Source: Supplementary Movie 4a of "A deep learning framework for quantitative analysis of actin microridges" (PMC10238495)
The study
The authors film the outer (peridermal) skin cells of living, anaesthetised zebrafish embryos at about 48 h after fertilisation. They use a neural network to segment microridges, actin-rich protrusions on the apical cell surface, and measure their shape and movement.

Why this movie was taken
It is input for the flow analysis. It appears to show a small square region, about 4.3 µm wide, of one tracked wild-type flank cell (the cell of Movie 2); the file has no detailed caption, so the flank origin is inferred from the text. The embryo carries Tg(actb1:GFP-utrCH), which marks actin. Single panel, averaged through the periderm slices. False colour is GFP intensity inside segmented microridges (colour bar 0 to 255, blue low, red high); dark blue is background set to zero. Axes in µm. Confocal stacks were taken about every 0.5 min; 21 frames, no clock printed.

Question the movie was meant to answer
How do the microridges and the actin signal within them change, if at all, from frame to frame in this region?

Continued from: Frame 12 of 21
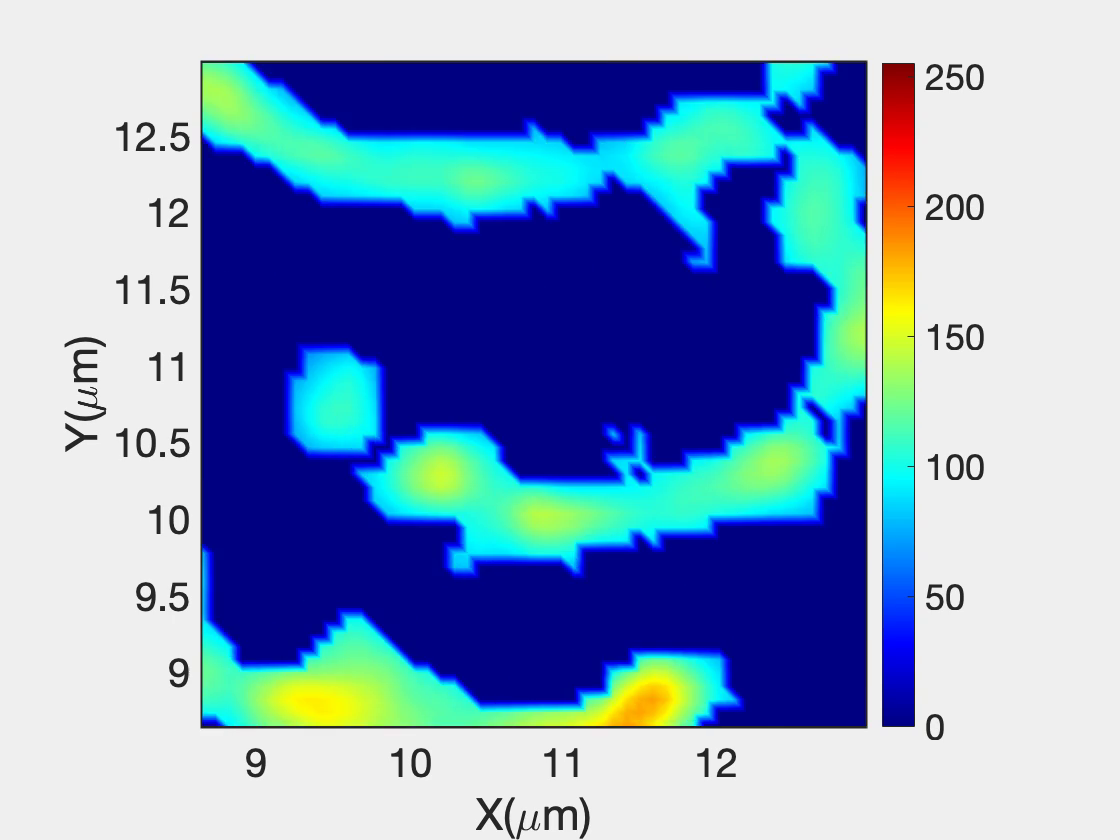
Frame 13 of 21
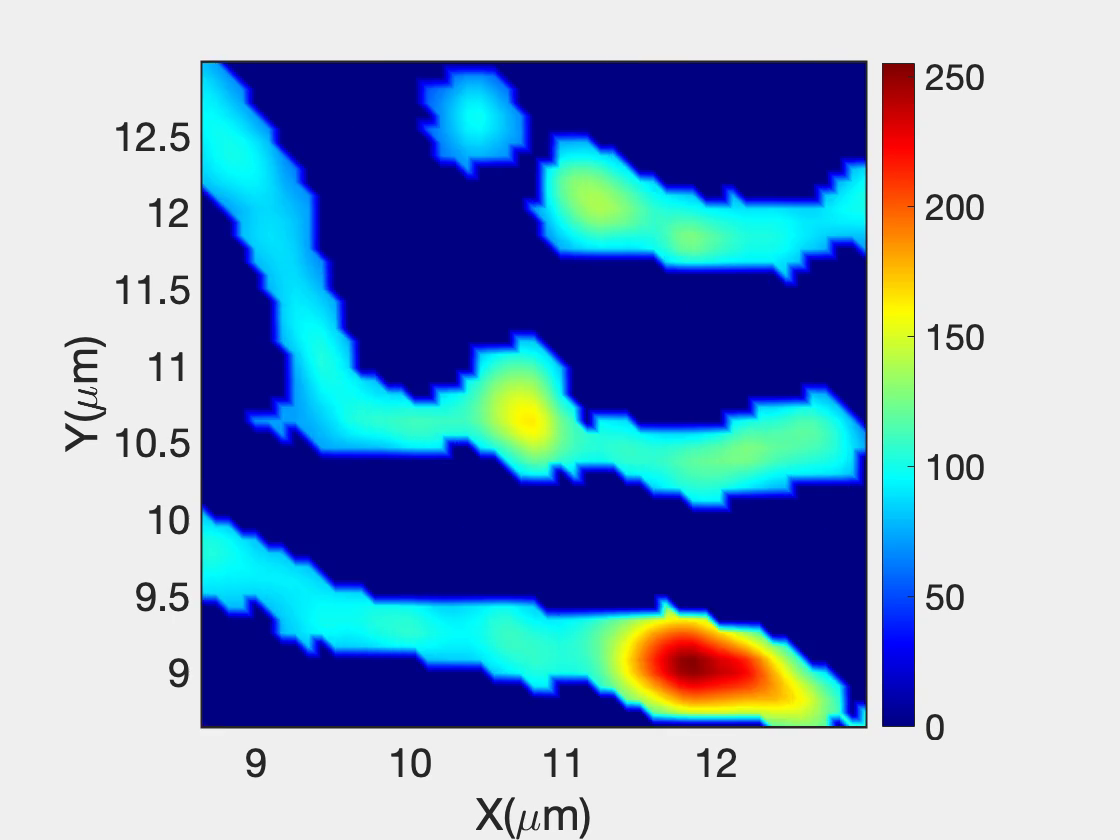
The ridges keep their arrangement while the pattern shifts, and the actin inside them changes locally. The weak round patch, the middle ridge beside it and the lower ridge below can all be matched if the pattern shifted about 2 µm, up and right. This agrees across the surrounding cell surface, so it is a shift of framing or cell outline, without rebuilding. The lowest ridge, with its cluster near 250, was outside the region before; the whole-cell view shows that cluster already just as dense there, so its brightness is not sudden assembly.

Within the lower ridge, the left node holds near 165 while GFP-utrophin in the right node drops from about 185 to 125. The unsegmented whole-cell view, where the edge does not cut that node, shows a similar fall (about 175 to 120). Uniform dimming would not do this, so filaments there probably disassembled or spread along the ridge. The round patch persists, slightly weaker and still separate from the middle ridge's free end, with no sign of rejoining yet.

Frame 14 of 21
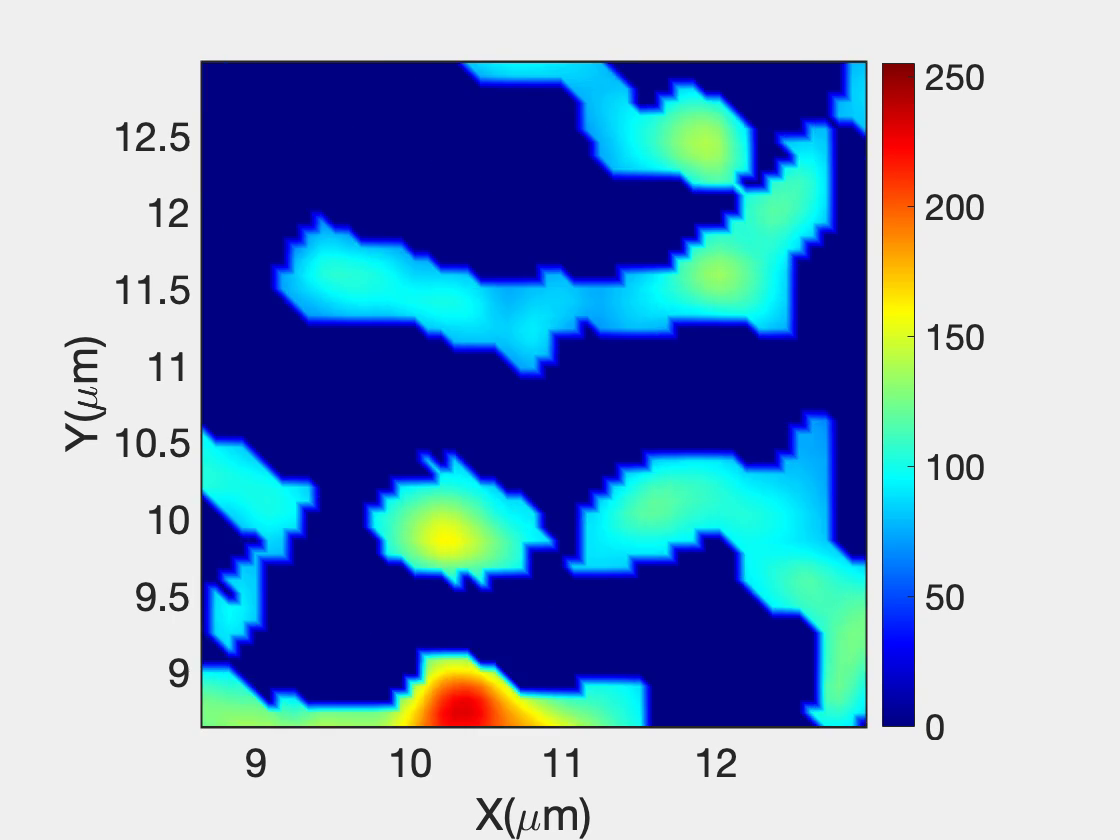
This frame again does not continue from the one before. The surrounding ridge pattern correlates only about 0.5 with the previous frame but about 0.8 with the earlier mismatched frame, after a shift of only about 0.2 µm. Those two are therefore probably neighbours in time, and changes read against the immediately preceding frame would compare moments that may be minutes apart.

Set beside that likely neighbour, whichever came first, the cell redistributes actin unevenly. The dense cluster on the lowest ridge is similar in both (about 245 and 230, cut by the edge). The dense cluster at the lower ridge's left bend, just outside the region here, differs strongly: near 250 there and about 130 here in the whole-cell view. The lower ridge's central node is unchanged near 165, but here it stands as an island behind a gap of about 0.4 µm, where there it was part of a continuous ridge with a broad right-hand node near 160. The middle ridge's right part is also weaker here (about 165 to 175 against 135). Focus or frame scaling alone would not leave two clusters steady while others differ by half, so local turnover, or contraction gathering filaments into the island, probably contributes; thresholding may exaggerate the gap.

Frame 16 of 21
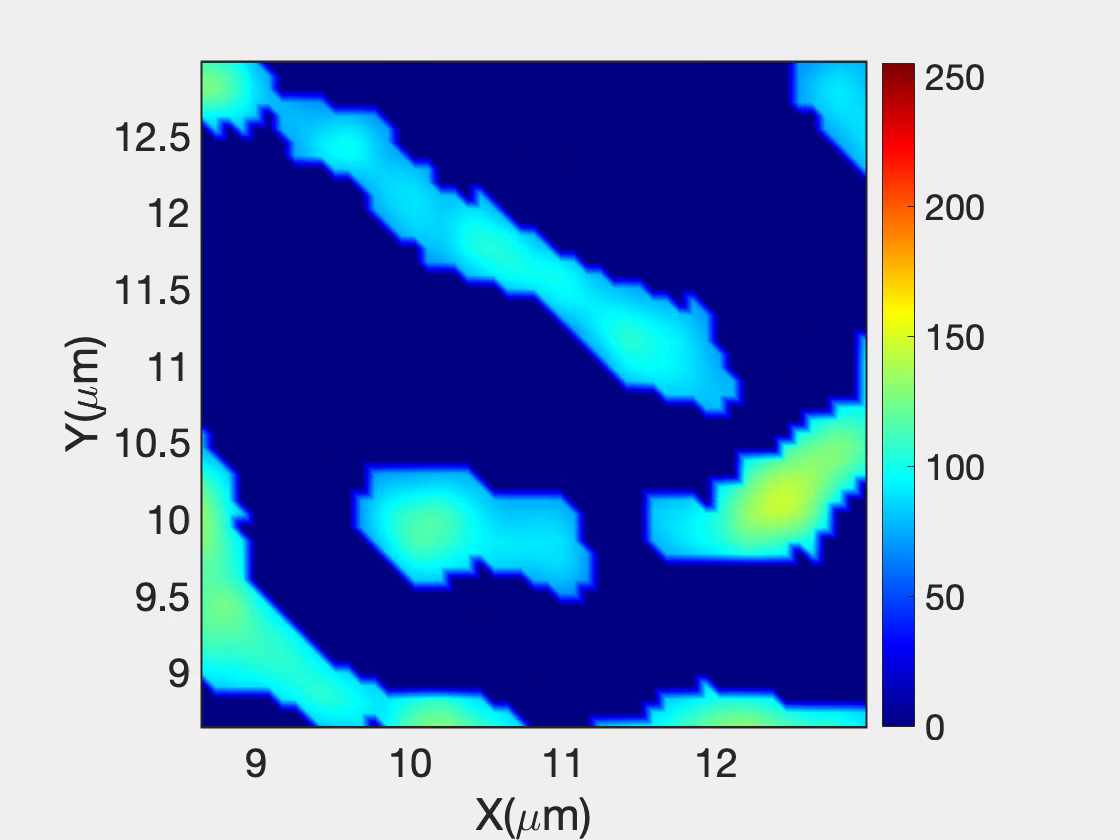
The ridges briefly link up and part again. First, with little common motion, the lower ridge's island gains a weak bridge (about 95) to the arched ridge on its right, and its left gap narrows, so its isolation is probably reversible. The upper oblique ridge and the middle ridge also merge at a fork, with actin near 130 filling the slit between them.

The whole pattern then shifts about 1.4 µm downward, again in step across the surrounding cell surface. On that match, the long oblique ridge is one arm of the fork, mostly carried into view and now separate again. The middle ridge below it loses its narrow neck, leaving a 0.4 µm gap, while its right node rises from about 125 to 150 and the oblique ridge dims from about 130 to 100. Focus alone cannot explain opposite changes; local contraction gathering F-actin, or assembly there with disassembly in the links, probably contributes. The lower ridge's left part appears to touch the island at the margin. The dense cluster on the lowest ridge falls to about 180 and then leaves the region; the whole-cell view shows it still near 195 there, so it was carried out rather than lost.

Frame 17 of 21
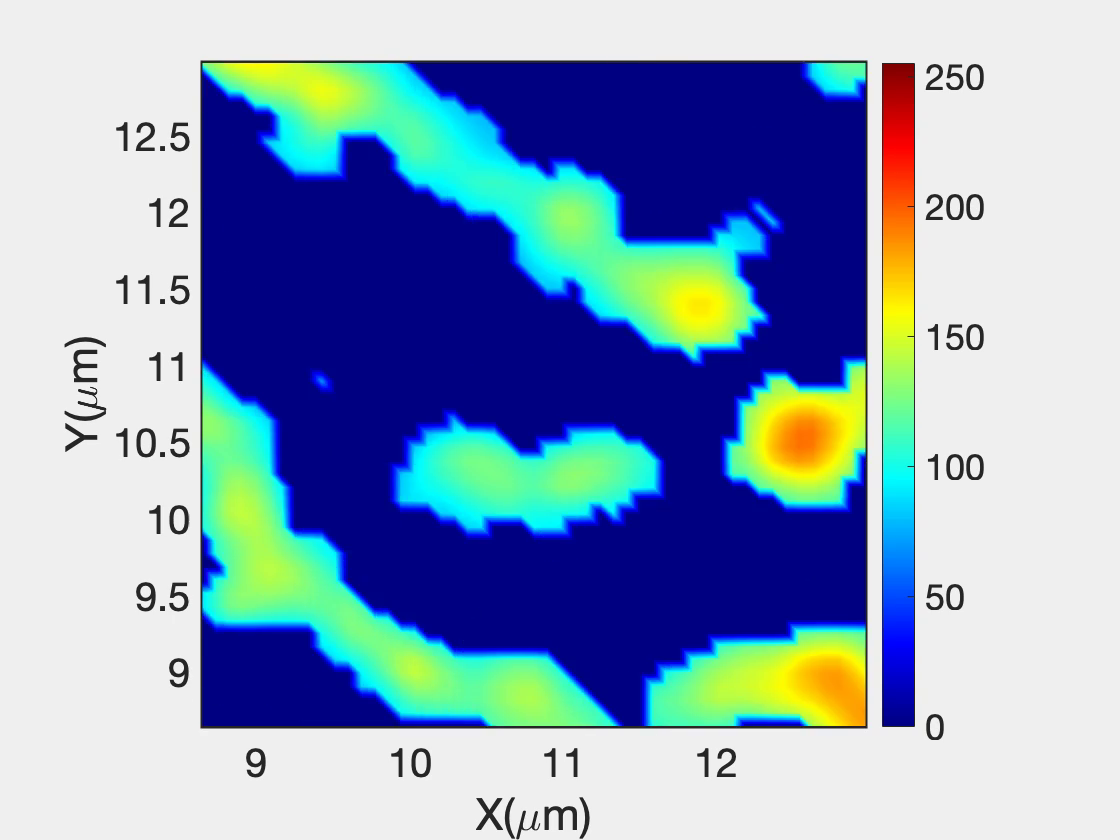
The ridges concentrate actin into clusters while their layout holds: one common shift of about 0.3 to 0.5 µm, up and right, matches most of them. GFP-utrophin rises almost everywhere, so focus or frame scaling probably contributes, but the gain is uneven. The oblique ridge's free end rises from about 100 to 165, and the cluster in the middle ridge's right part from about 150 to 200, while the left node of its short left part gains only about 10 and the right node about 40.

The right-hand cluster also rounds up, and its weak left tail shortens by about 0.3 µm, so local contraction may be drawing F-actin inward; assembly in the cluster with disassembly in the tail would look similar. Its gap to the short left part persists, near 0.45 µm, so the two parts of the middle ridge have not rejoined.

The lower ridge, now back in view, runs unbroken from the left to its former island, which confirms that the island's isolation was reversible. On its other side a gap now separates the island from the arched ridge, where a weak bridge had formed a minute before. A weak spur and speck at the oblique ridge's end are too close to threshold to call new pegs.

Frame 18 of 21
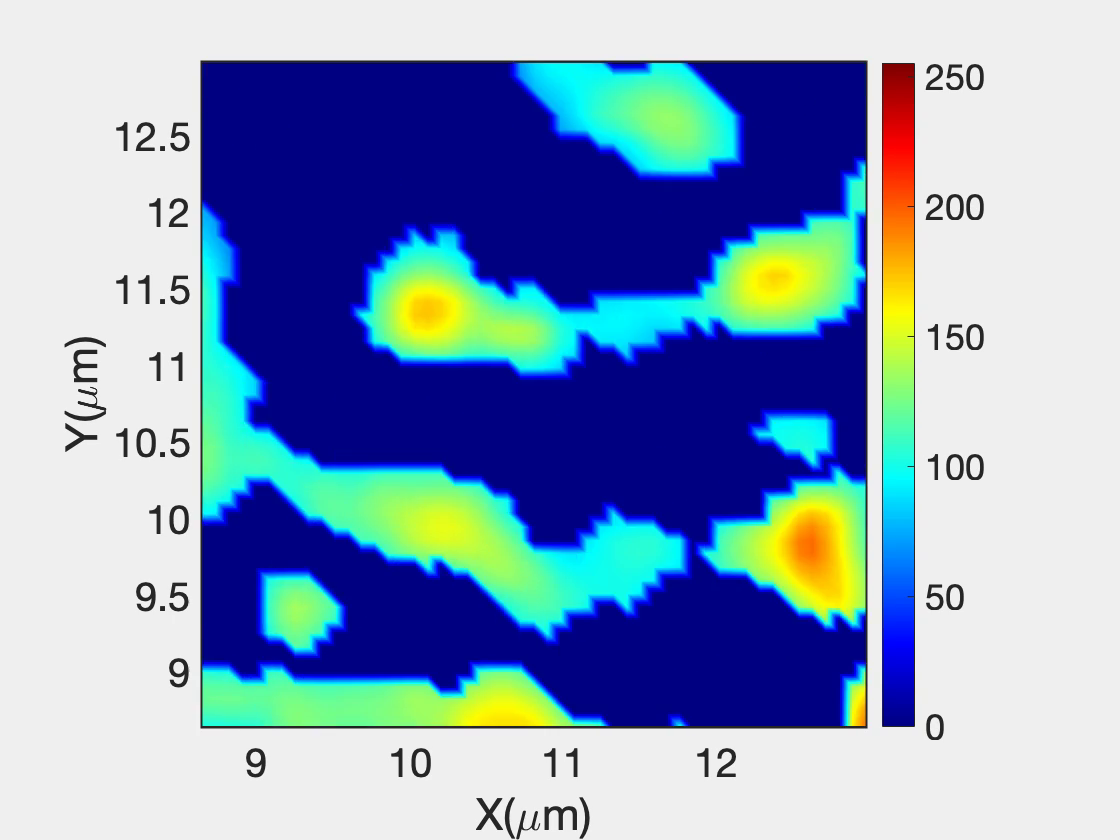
The cell re-links the two parts of the middle ridge. After a shared shift of about 1.2 µm, up and slightly left, a weak actin thread (about 90 to 95) spans the former 0.45 µm gap between its short two-node left part and the dense right-hand cluster.

F-actin also redistributes unevenly: the left node rises from about 125 to 180, while the cluster it has joined falls from 200 to 175 and the oblique ridge's end from 165 to 135. Focus alone would not produce opposite changes. The cluster's earlier contraction may have relaxed, letting filaments spread into the link, though assembly there would look similar. The nodes moved about 0.2 µm further apart, so they were not simply pulled together.

A weak patch (about 95) appears above the lower cluster: perhaps a new peg, or actin just crossing threshold. A brighter round patch (about 135) lies below the lower ridge's left part. Its place was outside the region before, but the whole-cell view shows only weak signal there (about 75), so actin accumulated within one interval, as a peg or a short-lived side cluster.

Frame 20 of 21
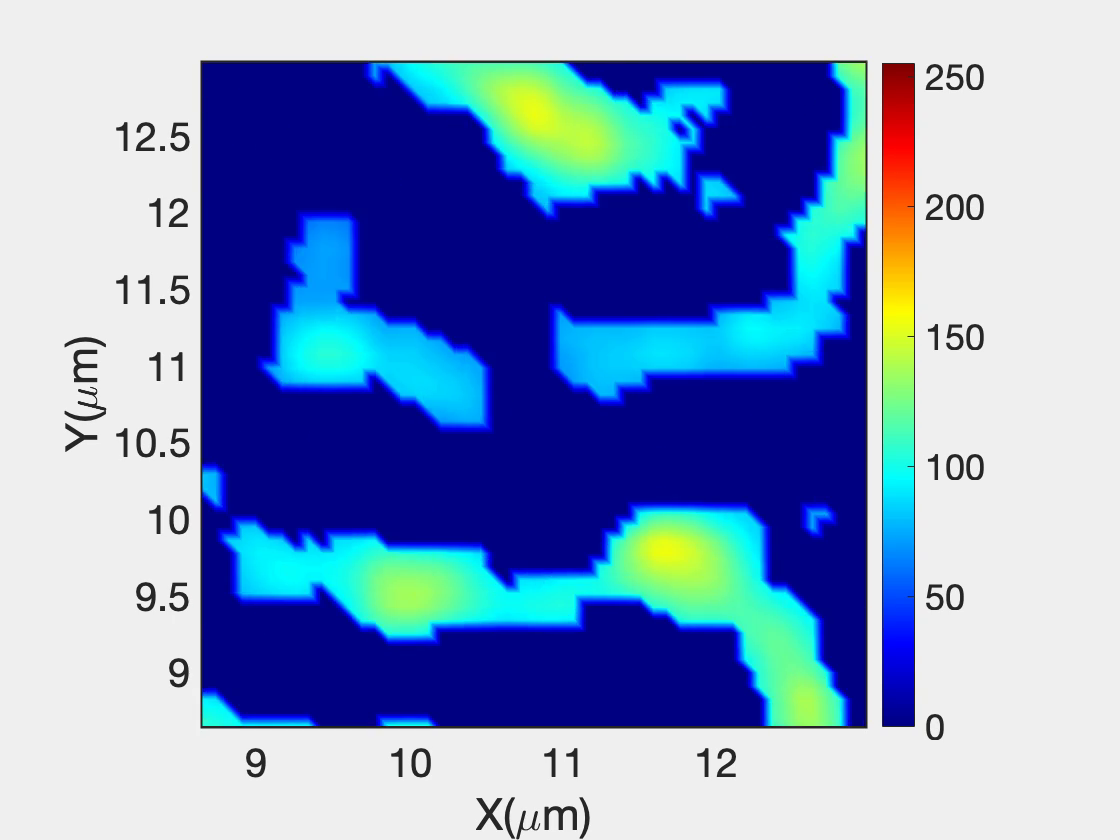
The middle two-node ridge loses F-actin and comes apart again, while the ridge below joins its dense right-hand cluster. GFP-utrophin first falls in nearly every ridge, so focus probably contributes. Half a minute later the ridge above recovers (about 115 to 155) and the lower one partly recovers, but the middle ridge's left node stays near 105, down from 170, and its former right cluster near 90. Filament disassembly there is therefore likely. Its link first opens beside the cluster, then refills there as a gap of about 0.5 µm opens nearer the left node, with actin close to threshold.

In the lower ridge, the gap fills within one interval and stays bridged, and its two actin peaks draw closer, from about 2.4 to 1.8 µm apart. Local contraction could pull them together, though actin redistribution could also move the peaks. Its left connection opens.

The weak patch above the lower cluster has vanished, so it was probably not a lasting new peg. The brighter round patch also disappears, by disassembly or defocus.

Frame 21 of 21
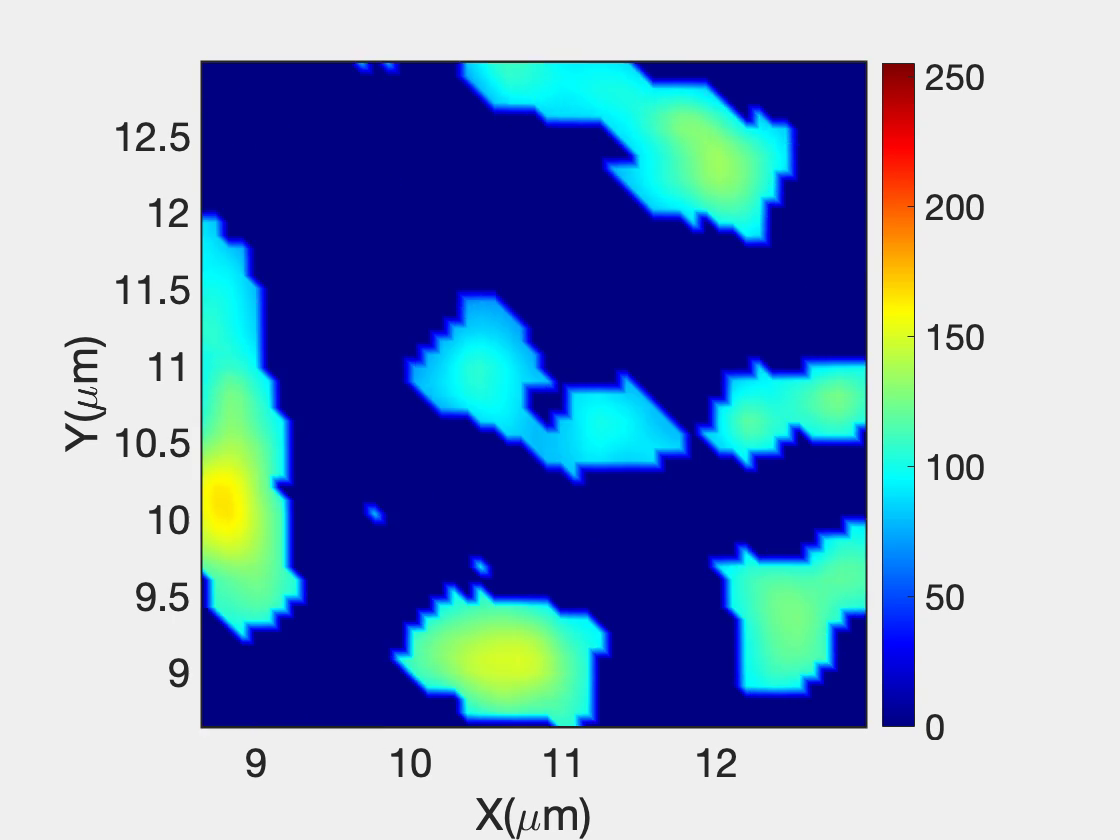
The ridges keep exchanging links to the last frame: the lower ridge breaks into islands while the middle one nearly rejoins. Most structures fit a shared shift of about 0.6 to 1 µm, right and slightly down, so the dense left-edge ridge was carried in; the whole-cell view shows that it also gained actin (about 120 to 160).

On that match, the lower ridge's bridge is lost, leaving a gap of about 0.8 µm. Its left cluster compacts and rises from about 140 to 155, while the right one, less surely matched because its shape changed, falls from about 160 to 125. Contraction into the left cluster, or assembly there with disassembly in the bridge, would fit. The fusion in my last note was therefore probably temporary.

In the middle ridge, the 0.5 µm gap narrows to about 0.1 µm and GFP-utrophin in its right part recovers from about 90 to 125, so its F-actin loss was reversible too. The upper ridge dims, arguing against focus alone.

This last frame's surrounding pattern matches the movie's first frame about as well (correlation 0.78) as some half-minute neighbours match each other, though it matches frames 8 to 13 only at about 0.5. The movie's last and first frames are therefore probably adjacent in time, with frames shown out of order. Across the set, the same ridges persist while their actin clusters and weak links fluctuate within a minute.

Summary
The periderm cell carries apical microridges whose stable F-actin (GFP-utrophin CH) is gathered into dense clusters joined by weaker links. The 21 frames, about 0.56 min apart, span about 11 min but are probably not in time order. Pattern similarity falls at frames 10–11, 11–12 and 13–14, while frames 11–14, 21–1 and 10–12 match as neighbours. The order 11, 14–21, 1–10, 12, 13 fits smoothly and is what sorting unpadded numbers as text would produce; sister Movie 3a breaks at the corresponding places. In that order the same upper, middle and lower ridges persist throughout, with no sudden rearrangement. The lower ridge beads and rejoins (frames 3–6), the middle ridge separates and rejoins (8–10), and links open, close and reopen (14–17, 17–21). In earlier work, Arp2/3 and contraction shaped these ridges (PMC7535935), and photoconverted actin was exchanged within a few minutes (PMC4309568). Such turnover or local contraction probably drives the fluctuations here, but neither was observed directly.

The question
The movie answers partly. Within half a minute, clusters brighten, dim and sometimes change spacing, and links open and close. Best support comes from opposite or unequal changes in neighbouring structures, which focus or frame scaling alone cannot explain (frames 5–6, 8–9, 12–13, 17–18, 20–21). Overall brightness is less useful, because each frame appears scaled to its own brightest point. Movement is not answered: common shifts of about 0.2–2 µm dominate, and in Movie 2 each frame is re-centred on a cell outline that changes. They therefore probably reflect framing or cell outline rather than ridge flow, and no clearly independent ridge motion was found. Lasting fusion, breakage or new ridge formation is not shown, because links often reverse and thresholding can create gaps. Comparisons across frames 10–12 and 13–14 should not be read as half-minute changes.

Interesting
1. Weak links repeatedly opened and refilled (frames 2–6, 8–10, 14–17, 17–21). The membrane fold may stay continuous while its actin thins: in other periderm cells with extra keratin, the protruding surface kept its shape after F-actin was disrupted (PMC7535935). I am moderately sure of the fluctuation, less so of true parting. Unsegmented images with a membrane marker and a keratin reporter, filmed faster, would test this.

2. Neighbouring clusters changed in opposite directions, as when one node rose from about 125 to 180 while its newly linked partner fell from 200 to 175 (frames 17–18). Actin may be shared, or each site may turn over independently. The opposition is fairly secure, the mechanism is not. Photoactivated actin would reveal transfer; myosin II imaging, with separate myosin or Arp2/3 inhibition, would test the drivers, since myosin II was found dispensable for ridge length in one study (PMC4309568).

3. The frame order matters for the flow analysis. Movie 4b prints consecutive times for this region in the same file order, so strain values at the mismatched steps could compare unrelated moments. Confidence in the order is high from the images, but the raw acquisition times, which I have not seen, would settle it.

